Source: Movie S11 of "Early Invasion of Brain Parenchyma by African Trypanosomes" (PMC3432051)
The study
The authors infect mice with fluorescent bloodstream-form African trypanosomes and film the small blood vessels of the cerebral cortex in living, anaesthetised animals, through a cranial window, at different times after infection. They ask how the parasites relate to the brain vessels and tissue, and what state the vessels are in.

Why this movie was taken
It covers an early time, 5 h after intravenous injection of 10^6 parasites, with Trypanosoma brucei brucei GVR/35, a strain that causes chronic brain disease in mice. The host is a female C57Bl/6 mouse about four months old. Green: parasites labelled with the cell tracker dye PKH67. Red: vessel lumen, filled with injected fluorescent albumin (BSA-Alexa 647). Blue: nuclei (Hoechst 33342). Single-panel confocal time series, 50 frames; the field includes a postcapillary venule. Frame interval and total duration are not stated; no clock or scale bar is visible in the frames supplied.

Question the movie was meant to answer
5 h after infection, where are the parasites relative to the vessels, do they move, and what is the condition of the vessels (blood cells in them, containment of the red marker)?

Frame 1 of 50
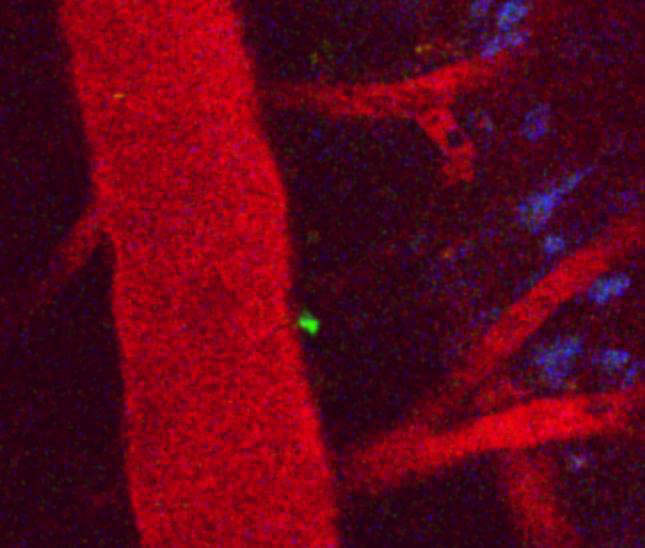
The cortical circulation is draining here: a wide venule runs through the field, and narrower branches, probably postcapillary venules and capillaries, meet or approach it. In healthy brain, tight junctions between endothelial cells hold albumin in the blood. Around venules, endothelial and glial basement membranes can enclose a perivascular space, a known stop for cells leaving the blood before they reach the tissue proper. The experiment asks whether trypanosomes have got past the endothelium within 5 h, long before brain disease, and whether the vessels have suffered.

The albumin tracer fills the lumens and ends sharply at the venule wall, with dark tissue beside it, so there is no gross leak. The large venule looks almost evenly filled, probably because fast-moving red cells, which exclude tracer, blur during the scan. Two dark gaps, one in a small upper side branch and one near the far end of a lower branch, are probably blood cells. Hoechst marks scattered nuclei in the tissue and near small branches, but no row of leukocytes lines the venule.

One compact PKH67-labelled body, presumably a trypanosome, lies just outside the venule's lumen. It carries only tissue-level tracer signal and a dark rim separates it from the blood, so it is probably in the wall or perivascular space; one optical plane cannot separate these. It is shorter than a fully extended trypanosome, so it may be tilted through the plane, folded or damaged. A thin PKH67 streak inside the venule may be another parasite, caught in one or two scan lines as blood carries it past. Motility needs later frames.

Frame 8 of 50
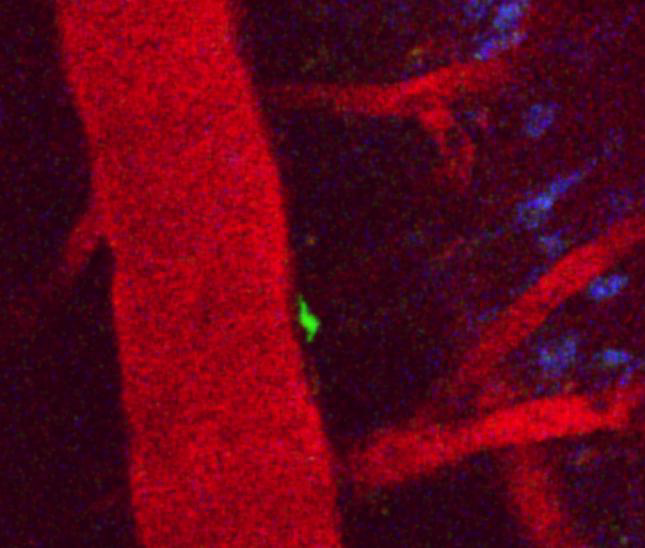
The trypanosome beside the venule is probably alive and writhing in place. Its PKH67-labelled body goes from compact to elongated, with a tapered end along the wall, shortens at frame 6 and extends again, while staying at the same site outside the tracer. Between frames 1 and 2 its long axis swings through about 60° while the wall beside it hardly tilts, and its visible length nearly doubles by frame 4. Focus drift could contribute, but these repeated changes suggest flagellar beating that bends the body without carrying it away, as expected if the wall or a narrow perivascular space confines it.

Other parasites are probably circulating: brief, thin PKH67 streaks appear in the venule, two at frame 5 and one at 6. A brighter, curved and thicker one spans a narrower oblique branch at frame 7, as expected where blood moves more slowly and the scan catches more of the body. Each is gone by the next frame.

The dark, probable blood cell in the small branch stays throughout, implying slow or stalled flow there, and the gap in the lower branch does too. The small branch is fainter at frame 8, from altered filling or focus. Albumin remains contained around the venule.

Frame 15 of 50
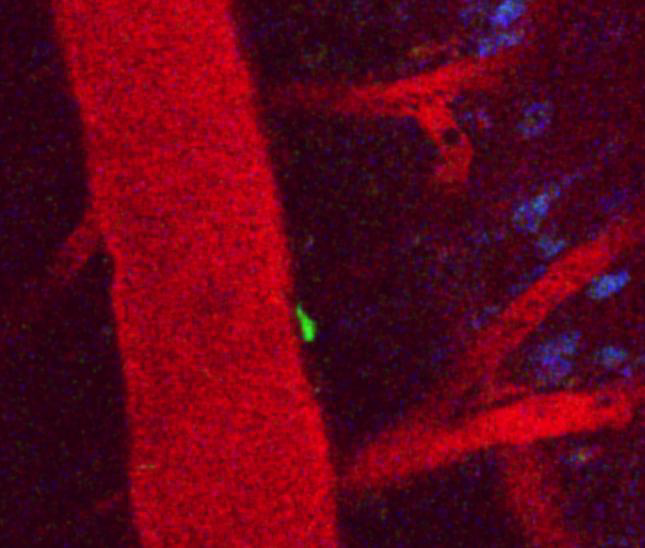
The trypanosome beside the venule still holds its place, so it is retained at the wall or just outside it rather than travelling along the vessel, and it keeps bending there. Its body broadens at frame 9, narrows at frame 10 and is wedge-shaped by frame 15, with the tapered end kept near the lumen edge. The venule's outline also bulges slightly between frames, so pulsation or breathing during the scan could distort the parasite a little. Yet between frames 13 and 14 the body swings about 20° further out from the wall and shortens while the wall's slope barely changes, which favours flagellar bending.

Flow differs between vessels. The small branch refills by frame 9, so its fading was probably a focus shift, and its round dark cell occupies the same spot through frame 15, strengthening the case for local arrest. It shows no clear Hoechst signal, which leans toward a red cell, although a leukocyte with a poorly stained nucleus is not excluded. The gap near the far end of the lower branch also stays put. The venule remains evenly filled, with a faint thin streak at frame 15 that may be another circulating parasite. No albumin visibly leaks around the retained parasite.

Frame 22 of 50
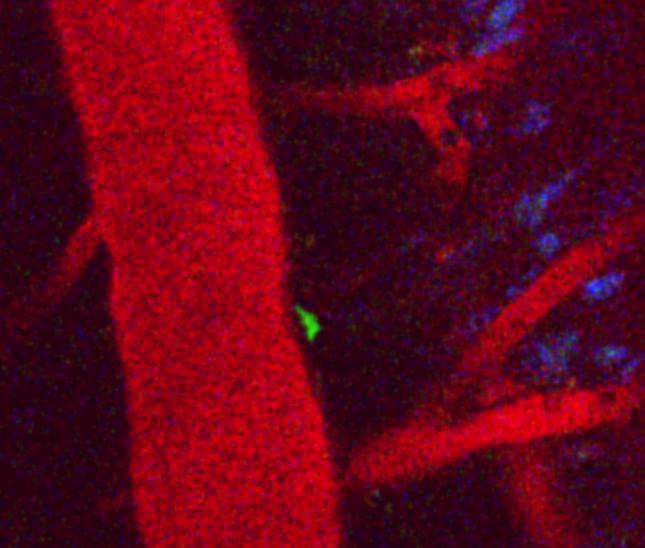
The trypanosome at the venule wall probably is bending by its own flagellar beat while staying anchored or confined. Its body is knobbly at frame 16, curved at 17, stretched along the wall at 19 and slanted at 21. By 22 it is a short wedge with a side projection pointing away from the vessel. The wall beside it has much the same slope at 17 and 21, yet the parasite leans about 20° further out, so wall pulsation alone explains this poorly; small focus shifts could still contribute. It has made no net progress along the vessel or into the tissue.

Other parasites are still being carried in the blood: single clear PKH67 streaks cross the venule at frames 19 and 20, and more than one at 21. Each lasts one frame and is only a scan line or so thick, as expected for fast transit.

The small branch keeps its dark blood cell, and the lower branch keeps the gap near its far end, suggesting a second slow or stalled cell. A shallower notch, only faint before, becomes clear on the same branch's margin by frame 22; it could be a cell settling on the wall, or a wall bulge coming into focus. Albumin remains contained.

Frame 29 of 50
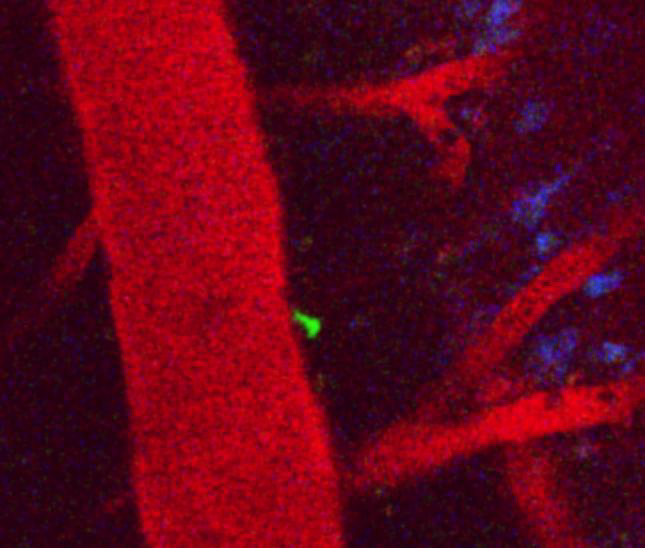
The trypanosome at the venule wall keeps bending without advancing, so its flagellum is probably still beating while something holds the cell in place. It lies compact along the wall at frame 23, stretches into a curve at 24 and slants at 27 and 28. By 29 its narrow end touches the lumen edge and its blunt end points into the tissue. The narrow end stays near the wall throughout, consistent with a tether or a tight space there, though tilt through the focal plane could mimic this.

Blood-borne parasites still pass: one thin PKH67 streak crosses the venule at frame 24 and two lie on the same scan line at 28, each gone by the next frame shown.

The small branch retains its dark cell. The lower branch shows one or two gaps near its far end, recurring at similar sites, which fits slow or lodged blood cells, although successive cells could look alike. The vessels otherwise remain filled, and no albumin leak appears around the retained parasite.

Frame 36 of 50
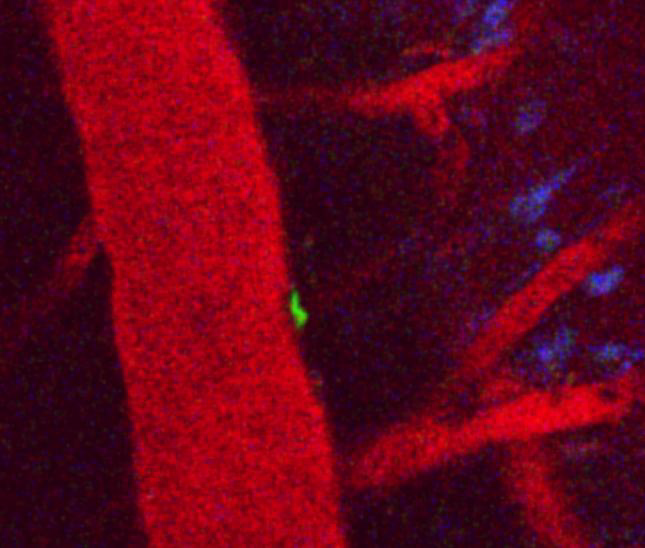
The trypanosome at the venule wall is held in place while its body bends through frame 35, then makes a first small move. It straightens along the wall at frame 30, kinks by 31, forms a wedge against the lumen edge at 33 and slants outward again at 34. From 33 to 34 the small branch looks nearly the same, so focal drift is a weak explanation there and flagellar beating a better one. At 36 the parasite lies thin along the wall, about a quarter of a body length nearer the upper small branch than before. The plane also shifts at 35–36, so this one step could partly be a different slice through a tilted body.

Blood-borne parasites keep passing: PKH67 streaks cross the venule on two scan lines at frame 30, with single ones at 31, 34 and 35.

The small branch shows its dark cell through 34. The arm fades at 35–36, as at frame 8, but a dim round gap remains at the same site at 36, so the cell has probably slipped partly out of focus rather than washed away. The lower branch keeps its far-end gap throughout, strengthening the case for a lodged blood cell. Albumin shows no leak beside the parasite.

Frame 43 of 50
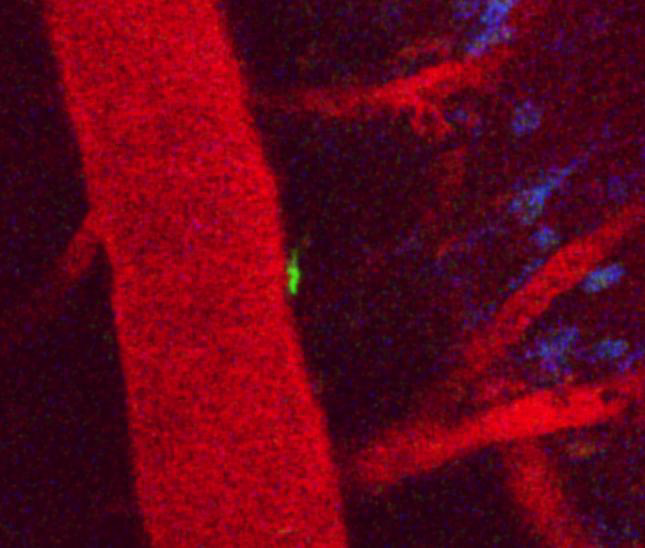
The trypanosome beside the venule now creeps along the wall, probably driven by its own flagellum. It advances a little under one body length between frames 36 and 43, toward the upper small branch, while nearby nuclei and faint spots beside the wall barely shift, so tissue drift cannot explain it. The advance is uneven: a step by frame 38, a slower stretch through about 41, then another step by 42. Its slimmer end leads, as expected for a trypanosome swimming flagellar tip first, and tilts away from the lumen at 42. As it travels it lies closer to the lumen edge than before, almost touching the tracer at 42–43, and it goes no deeper into the tissue. That suggests a guiding wall or perivascular space, though one plane cannot say exactly which layer holds it.

Thin PKH67 streaks at 37, 41 and 43 fit blood-borne parasites still passing. The lower branch keeps its far-end gap, probably a lodged blood cell. The upper small branch is faint and patchy, likely from focus, but its round dark cell shows again at the same site at frame 39, so it has not washed away. Albumin remains contained beside the parasite.

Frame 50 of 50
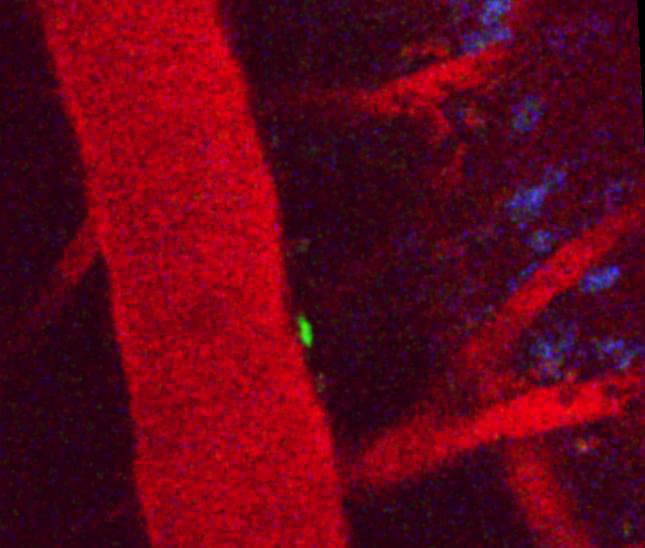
The trypanosome beside the venule now turns back, creeping along the wall away from the upper small branch. It covers about one and a half body lengths, more than the advance of the last interval, so it passes its earlier resting site and ends about a third of a body length beyond it. It retreats at frames 44–47, slips slightly forward again at 48–49, then steps back at 50, while nearby nuclei hardly shift along that axis. Movement both ways argues against passive drag by steady flow and favours the parasite's own flagellum. The slimmer end now mostly trails, so it is probably backing up; in other work, trypanosomes in narrow-spaced pillars or collagen swim backward by reversing the flagellar beat (PMC3499580). It folds into wedge and L shapes at 44–47 and looks compact at 50, partly perhaps from tilt. It remains outside the tracer without penetrating deeper, as if probing a narrow space, though the plane cannot prove it crossed the endothelium.

A thin streak at 45 and a pair at 47 fit parasites still circulating. The lower branch keeps its far-end gap, and a dim round gap is still visible in the faint upper branch at 47 and 49, so probable blood cells are lodged in both. Albumin shows no gross leak.

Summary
Cortical venules collect blood from narrower branches, while a tight endothelium keeps albumin in the lumen. Trypanosomes circulate in that blood and swim by beating a flagellum. No time scale is given, so times are frame numbers, all about 5 h after injection.

One PKH67-labelled trypanosome stayed beside the venule, just outside the tracer, in every frame. Through frame 35 it bent, stretched and slanted with little net travel. It moved a quarter of a body length toward the upper small branch at 36, crept most of another body length by 43, then turned back about one and a half body lengths by 50. It ended slightly beyond its starting site and went no deeper into the tissue. The reversal favours self-propulsion within a confining space.

Other parasites probably passed in the blood as about twenty brief streaks, nearly all in the venule. Probable blood cells sat in two branches from the first frame: the upper one was still detectable, though dim, after that branch faded at 35–36, and the lower one stayed to the end. Albumin showed no gross leak.

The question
The movie answers most of it. One parasite lies just beyond the venule lumen. Its body carries about as little tracer as the tissue, whereas the streaks lie in full tracer, so it is probably in the wall or perivascular space rather than stuck inside the vessel. One plane and no wall marker cannot prove that it crossed the endothelium. It moves: its shape changes throughout, far more than the wall's slope does, and it creeps both ways between frames 35 and 50. Streaks in the lumen (for example frames 5, 21, 30 and 47) are brighter than anything similar in the tissue, which supports others circulating.

Vessel condition is clearer: the vessels stay filled, no leukocytes line the venule, and the fall of albumin signal outside the wall is the same at the end as at the start. In a companion movie with leakage, two days after infection with another strain, tracer fills a broad band around the vessel; nothing like that is seen here, though a small leak could be missed. Dark gaps suggest arrested blood cells in small branches. Without an uninfected control, they cannot be blamed on infection.

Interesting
1. The parasite switched from bending in place to creeping, then reversed with its slimmer end mostly trailing. It could be probing a narrow space and reversing its flagellar beat, as confined trypanosomes do in culture (PMC3499580). I am fairly sure of the reversal, but unsure of its polarity. Fast volumetric imaging with a flagellar or posterior marker would test this.

2. Faint, compact spots stay beside the venule wall on either side of the parasite (frames 15, 29, 36, 50), in line with it, and it creeps between them. They could be autofluorescent perivascular macrophages, which live around venules (PMC7154594), or cells holding dye or parasite debris. Confidence is low. Spectral imaging, CD206 labelling and uninfected controls would separate these, and might show whether the parasite shares their space.

3. Two gaps hold their sites for the whole movie while nearby vessels remain filled, and a shallower notch becomes clear on the lower branch's margin by about frame 22. They could be lodged cells, or for the notch a vessel-wall feature coming into focus. Capillaries also stall in healthy mice, mostly for less than 8 s (PMC10495839), so duration matters, and this movie has no clock. I am moderately confident that the sites are real. Line scans with labelled red cells, platelets and leukocytes, compared with uninfected mice, would show whether capillary stalling rises early.

